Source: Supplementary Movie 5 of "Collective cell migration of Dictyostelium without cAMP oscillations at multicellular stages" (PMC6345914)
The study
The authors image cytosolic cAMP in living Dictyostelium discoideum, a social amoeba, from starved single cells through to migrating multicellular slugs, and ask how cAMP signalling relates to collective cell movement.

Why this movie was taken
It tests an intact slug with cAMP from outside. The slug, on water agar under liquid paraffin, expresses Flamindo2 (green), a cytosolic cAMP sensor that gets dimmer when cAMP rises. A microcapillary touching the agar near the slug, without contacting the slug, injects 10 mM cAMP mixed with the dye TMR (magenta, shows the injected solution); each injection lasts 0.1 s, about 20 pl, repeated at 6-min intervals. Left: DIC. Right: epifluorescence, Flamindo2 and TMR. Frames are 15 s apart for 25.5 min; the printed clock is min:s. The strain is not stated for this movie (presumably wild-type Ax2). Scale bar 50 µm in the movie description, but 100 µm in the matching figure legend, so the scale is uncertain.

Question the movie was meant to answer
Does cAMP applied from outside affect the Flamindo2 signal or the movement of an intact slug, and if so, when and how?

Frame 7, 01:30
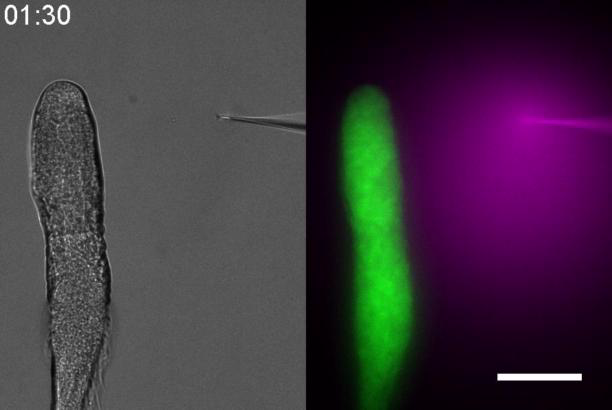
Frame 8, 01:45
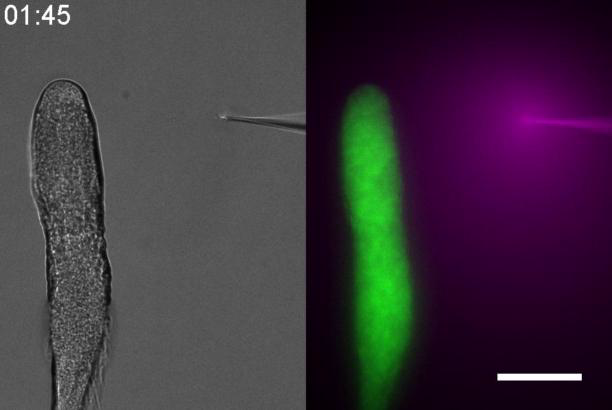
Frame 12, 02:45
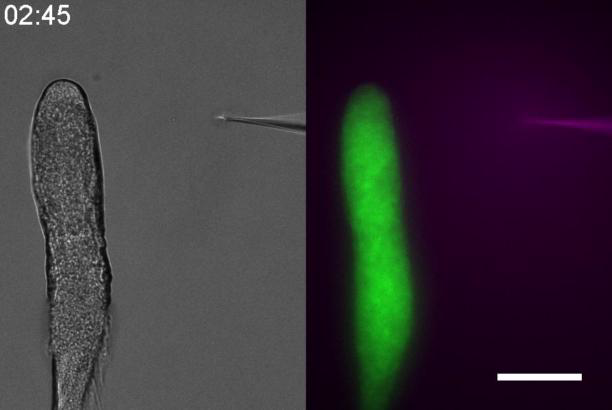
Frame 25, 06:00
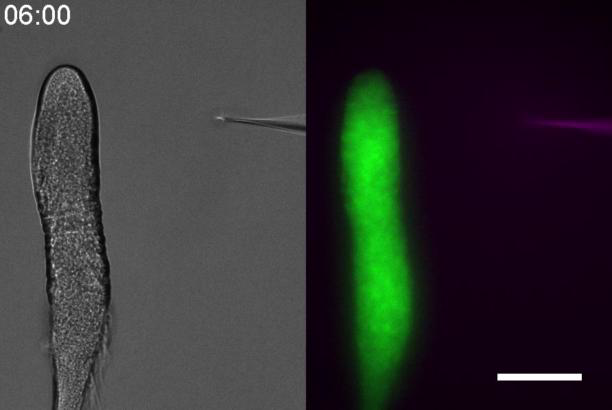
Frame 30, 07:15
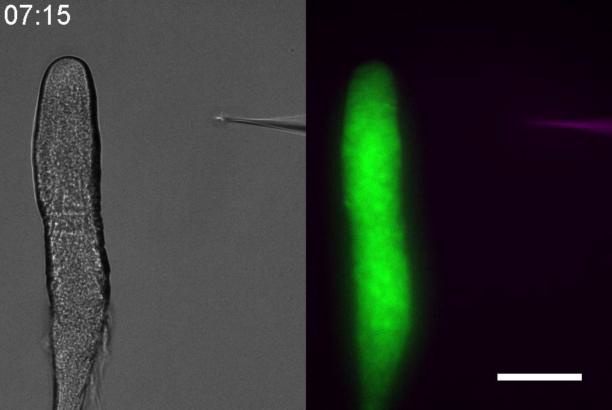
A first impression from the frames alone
Depth of the stall does not follow depth of the Flamindo2 dip. If cytosolic cAMP itself stopped the cells, deeper dips should bring deeper stalls. The notes' measurements do not line up that way. The third pulse (about half the dye of the first near the flank) gives a 7-12% dip but the cells lose only about two thirds of their speed. The fourth gives a smaller dip (about 4-8% in the broad part) yet the cells nearly stop. After the second pulse the waist and rear dim only 2-4%, although streaming behind the tip falls almost to zero. By inference, receptors may act on motility through a branch separate from cAMP synthesis, with the stall following outside dose more closely than internal cAMP. Cautions: there are four pulses in one slug, the measured regions differ because the tip leaves, and slow fading inflates the third dip.

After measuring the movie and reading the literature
CAMP stalls slug cells; dip depths cannot be ranked
Four puffs of cAMP beside one slug each slowed its cells and were followed by a small dimming of its internal cAMP sensor, but the dimming is too small and its baseline too unsteady to tell whether the stall follows internal cAMP or the outside dose.

The tests that would settle this finding, random-order doses, a dye-only pulse and a block of adenylyl cyclase, are not in the paper's movies. What follows concerns four pulses in one slug.

Each cAMP pulse slowed the cells, 4 of 4, beyond anything at 27 non-pulse frames. The sensor dimmed each time: 4 of 4 by raw drop, but only 3 of 4 once the slope before the pulse is allowed for; the fourth then falls inside the background range. Dye bleed and slug width do not explain the dips.

The finding claims that depth of stall does not follow depth of dip. That is not established. In tissue followed as it moves, mean dips are 8, 5.5, 9 and 5% raw, but 6, 11, 4 and 0% against the earlier trend, and 8, 2, 9 and 7% against a baseline joining before and after. Sham values reach about 5%. Stalls are no easier to rank: cells began at about 1, 0.6, 3 and 2.7 pixels per frame, so fraction lost, speed lost and speed left give different orders. The sharpest example, the rear after pulse 2, had hardly been moving; behind the tip, where speed fell most, the dip was 9.5-13%. In that pulse dip and loss go together; in the other three they are unrelated or opposed.

One result favours the finding: speed left during the stall falls in dye order, 4 of 4 pulses. But absolute loss does not rise with dose, and dose, time and starting speed change together. Onset timing does not help: speed leads the sensor in 17 of 36 segments and lags in 14. Recovery of speed is later in 24 of 36, with pulse 2 reversed.

The most likely account is similar dips scattered by drift. Dissociated slug cells respond flatly above about 1 uM, and I estimate about 10 uM in the agar; saturation inside the slug is inferred, not shown. The mechanism is untested.

Fig. 4d plots both curves for this experiment without comparing depths, and Fig. 3 already shows that speed and internal cAMP have no fixed relation across stages. The nearest paper opened, PMC6478855, reports loose coupling in streams; receptor branches beside ACA are established. What remains new is a rank order of four pulses in one slug: a reason for a dose experiment, not a result.

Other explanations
1. A receptor branch separate from cAMP synthesis stops the cells, the finding's reading (about 20% as what these data show). Needed test, block of adenylyl cyclase during the pulse: not available. For: residual speed follows dye in 4 of 4 pulses; speed recovers later than the sensor in 24 of 36 segments. Against: speed leads the dip in only 17 of 36 segments and lags in 14; absolute loss does not rise with dose; pulse 2 reverses the recovery order; the fast part of Flamindo2 responses may be cGMP.
2. Cytosolic cAMP itself stops movement (about 7%). For: dip and loss go together within pulse 2; speed lags the dip in 9 of 9 segments of pulse 1. Against: no positive relation within pulses 1, 3 and 4; in aggregation and tight mounds high cAMP goes with faster cells (Fig. 3). A threshold effect is not excluded.
3. Mechanical or optical artefact (about 3%). Against: capillary does not touch the slug, no green change beside it, width steady, slowing lasts minutes. For: brief backward movement after pulse 1 (-0.6 px/frame); no buffer-plus-dye control.

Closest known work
Nearest opened: PMC6478855. Internal cAMP and single-cell speed in aggregation streams; speed peaks about 2.5 min before cAMP, and the relation varies between cells and over time; authors infer speed depends on external gradient, neighbours and internal cAMP. Same loose coupling; differs in endogenous waves and streams. It cites cAMP injections into mounds and slugs (Rietdorf 1998; Dormann & Weijer 2001), not opened.
PMC6345914 (opened): the source; both curves plotted, depths not compared.
PMC11988041 (opened): review; cGMP/myosin and other receptor branches run beside ACA.
PMC3316131 (opened): ACA not required for chemotaxis.
PMC3795335 (opened): receptor phosphorylation affects pathways selectively; indirect.
PMC9300675 (opened): slug calcium bursts with faster migration; different stimulus.
Left as new: only that, in one slug, speed remaining during the stall ranks with dye over four pulses while dips do not.

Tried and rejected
Fixed windows: tissue streams through them and thins. Extrapolated trend as sole baseline: gives 0.3% for the fourth dip and -8 to 5% at sham frames. 'No correlation' as evidence: sign of the pooled value changes with baseline. Pulse 2 rear as counterexample: rear was already slow. My earlier reading that speed generally falls before the sensor: tested per segment and dropped, 17 of 36 lead, 14 lag. Dye bleed and width change: not found. Other movies as controls: no injection in any of four.

